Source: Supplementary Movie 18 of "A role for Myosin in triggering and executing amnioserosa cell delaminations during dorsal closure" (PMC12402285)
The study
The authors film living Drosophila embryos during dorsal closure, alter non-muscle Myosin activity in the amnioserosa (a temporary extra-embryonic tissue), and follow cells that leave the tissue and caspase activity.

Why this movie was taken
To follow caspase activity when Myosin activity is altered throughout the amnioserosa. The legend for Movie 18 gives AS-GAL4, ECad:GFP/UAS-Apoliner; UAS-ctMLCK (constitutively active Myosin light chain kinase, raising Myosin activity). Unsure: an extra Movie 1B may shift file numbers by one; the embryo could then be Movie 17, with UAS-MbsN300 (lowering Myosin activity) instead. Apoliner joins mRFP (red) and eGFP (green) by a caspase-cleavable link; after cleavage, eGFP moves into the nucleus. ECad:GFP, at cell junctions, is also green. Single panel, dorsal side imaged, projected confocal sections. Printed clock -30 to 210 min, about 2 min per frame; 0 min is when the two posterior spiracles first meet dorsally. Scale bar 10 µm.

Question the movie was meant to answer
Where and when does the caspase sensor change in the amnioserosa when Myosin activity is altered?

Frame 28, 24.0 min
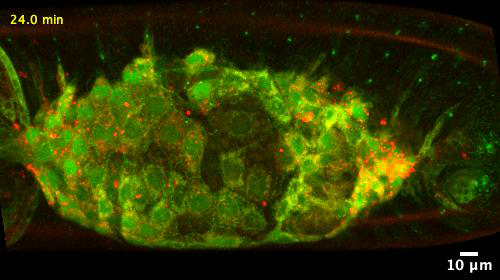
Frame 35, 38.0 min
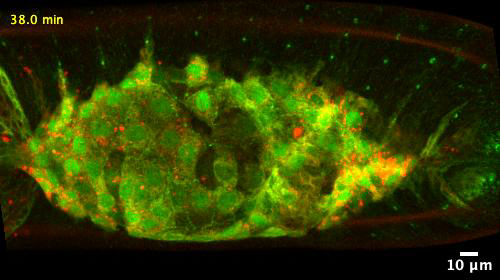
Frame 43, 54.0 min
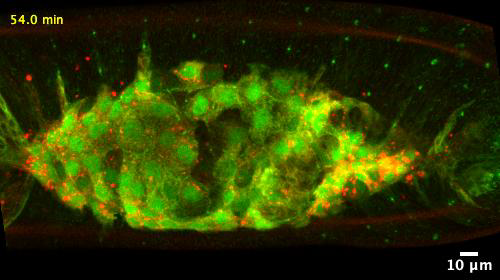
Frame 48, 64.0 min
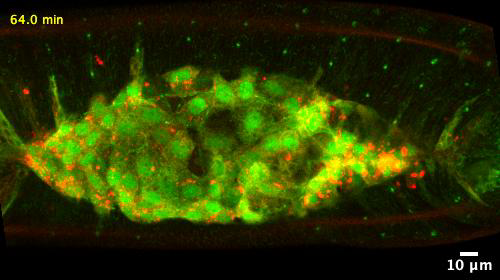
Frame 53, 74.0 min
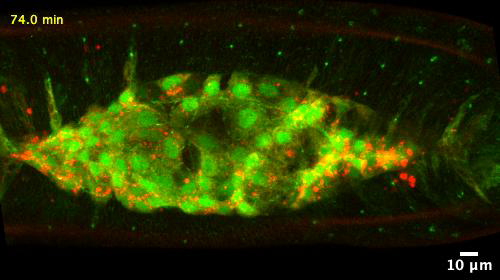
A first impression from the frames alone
Closure runs fastest after sensor cleavage is already widespread. Frames: filled eGFP nuclei are widespread by about 66 min, yet the sheet stays coherent, its flanks draw in fastest from roughly 54 to 98 min, and obvious fragmentation waits until after about 166 min. Established: Apoliner reports caspase cleavage, which does not always lead to prompt death, and caspases have been linked to force generation in the amnioserosa. Inference: these cells may hold sublethal caspase activity for over an hour while still adherent, possibly aiding contraction. Epidermal advance alone could also drive closure, and nuclear eGFP is a cumulative record that does not show caspase is still active.

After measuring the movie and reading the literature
Closure speeds up late without caspase sensor link
In one fly embryo the back closes fastest after a caspase sensor is already widely cleaved, but one embryo with cell-death genes silenced speeds up late as well, and the paper already says that most sensor-positive cells stay in the tissue.

The tests that could settle cause cannot be run: no movie combines lowered Myosin with blocked caspases, and none measures tension or cell death directly. What follows separates what is seen from what is untested.

Seen in one embryo. It is the MbsN300 embryo of Fig. 6C, with Myosin lowered, so the file number is shifted by one. Sensor cleavage spreads from the anterior. Green-red correlation falls from 0.81 at -30 min to 0.48 at 54 and 0.41 at 66, which is 60% and 71% of its total fall. The sheet narrows at 0.6-0.7 px/min at 0-26 min, 1.4 at 54-98 and 1.2 at 98-130, at three of three thresholds. The reader's order is right, but cleavage is advanced rather than finished, the peak is shallow, the areal rate is nearly flat, and debris leaves the posterior well before 166 min.

Comparisons, one embryo each. With reaper, hid and grim knocked down, where the paper reports no delaminations, closure still rises from 0.35-0.66 to 1.43-1.59 px/min in the same windows. With Myosin raised, over half of the index fall is done by 0 min, yet closure stays at 0.4-0.7 px/min; that genotype also changes mechanics, so it is weak evidence. The control shows cleavage before its fastest closure with per-frame thresholds and at the highest fixed threshold, but not at the two lower ones.

The best reading is two overlapping timetables. Slow and fast phases of amnioserosa contraction were published in 2014, as was slow late contraction of ctMLCK cells. Against this, the knock-down embryo peaks later than the control, and the source cites work in which suppressing apoptosis slows closure. A modest caspase contribution is therefore open; a necessary one is unlikely, subject to one embryo whose caspase activity was not imaged.

The more interesting half, cells staying in the tissue with cleaved sensor, is in the source paper. Apoliner activity does not inevitably lead to delamination, GC3Ai marks only delaminating cells, MbsN300 resembles control, and Diap1 blocks Apoliner; non-lethal roles are proposed. Late medioapical Rho persists under Diap1. Fig. S7 and S8 images could not be opened; their legends were read. Only the alignment of speed with cleavage is unplotted, and it gives no support for a causal link. I score it low.

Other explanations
Low caspase activity adds modestly to closure. For: cited work on apoptosis and volume decrease; later RHG peak (n=1). Against: RHG reaches a similar or higher rate (1.43-1.59 against 1.38-1.41 px/min at 54-98 min). Likelihood 0.35 and compatible with the best reading; as the sole cause of the fast phase, under 0.05.
Passive amnioserosa closed by the epidermis. For: Myosin is lowered, and the 2014 paper suggests extrinsic forces act on MbsN300 cells. Against: it also says enough Myosin activity may remain. Untested here; 0.15.
Projection artefact. For: the lower flank lies at the embryo outline until about 40 min. Against: the RHG embryo accelerates with its rim in view. It probably exaggerates the contrast; 0.1 as sole cause.
Nuclear eGFP without caspase. Against: Diap1 abolishes it according to the paper; under 0.05.

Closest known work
PMC12402285 (source, opened): nearest. Same movie and same conclusion that Apoliner-positive cells mostly stay. It differs only in not comparing closure speed with cleavage.
PMC3997421 (opened, passages): strain rate of amnioserosa cells rises in a slow and a fast phase; MbsN300 and ctMLCK measured, with ctMLCK cells contracting slower than wild type from 40 min. Same kinetics, no caspase sensor.
PMC9574642 (opened): no match for apoptosis or caspase.
PMC11472926 (not opened; abstract opening): larval epidermal cell removal, a related case.
Refs 16, 19, 37 and 38 of the source (apoptosis and closure speed, volume, tissue-wide caspase) were not opened and are known only through its text.
Left as new: only the one-embryo-per-genotype alignment of closure speed with the index.

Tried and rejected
Otsu hull unstable before 32 min. Column widths contaminated by epidermis. Gradient tracking locked onto the embryo outline. Automatic RHG mask failed before about 80 min; RHG edges were therefore seeded by eye and refined to the rim, and the seeds alone give the same acceleration (0.35, 0.63, 1.16, 1.60 px/min). Values near 140 min are unreliable.
Nuclear centre/annulus ratio scored rings as filled and template counts were few and noisy, so no per-cell fraction is claimed.
Threshold test that went against the reading: in the control, thresholds 60 and 75 lose the 54-98 min peak (0.43 and 0.74 px/min, against 0.51 and 0.96 at 26-54); only 90 keeps it (1.30 against 1.00), as does the per-frame threshold. My inference is that low thresholds leak into the epidermis. ctMLCK was tested at 75, 90 and 110 instead; at 2 of 3 its fastest window is 130-150 min (0.67-0.76) and at 110 it is 54-98 (0.68), all far below the main movie.

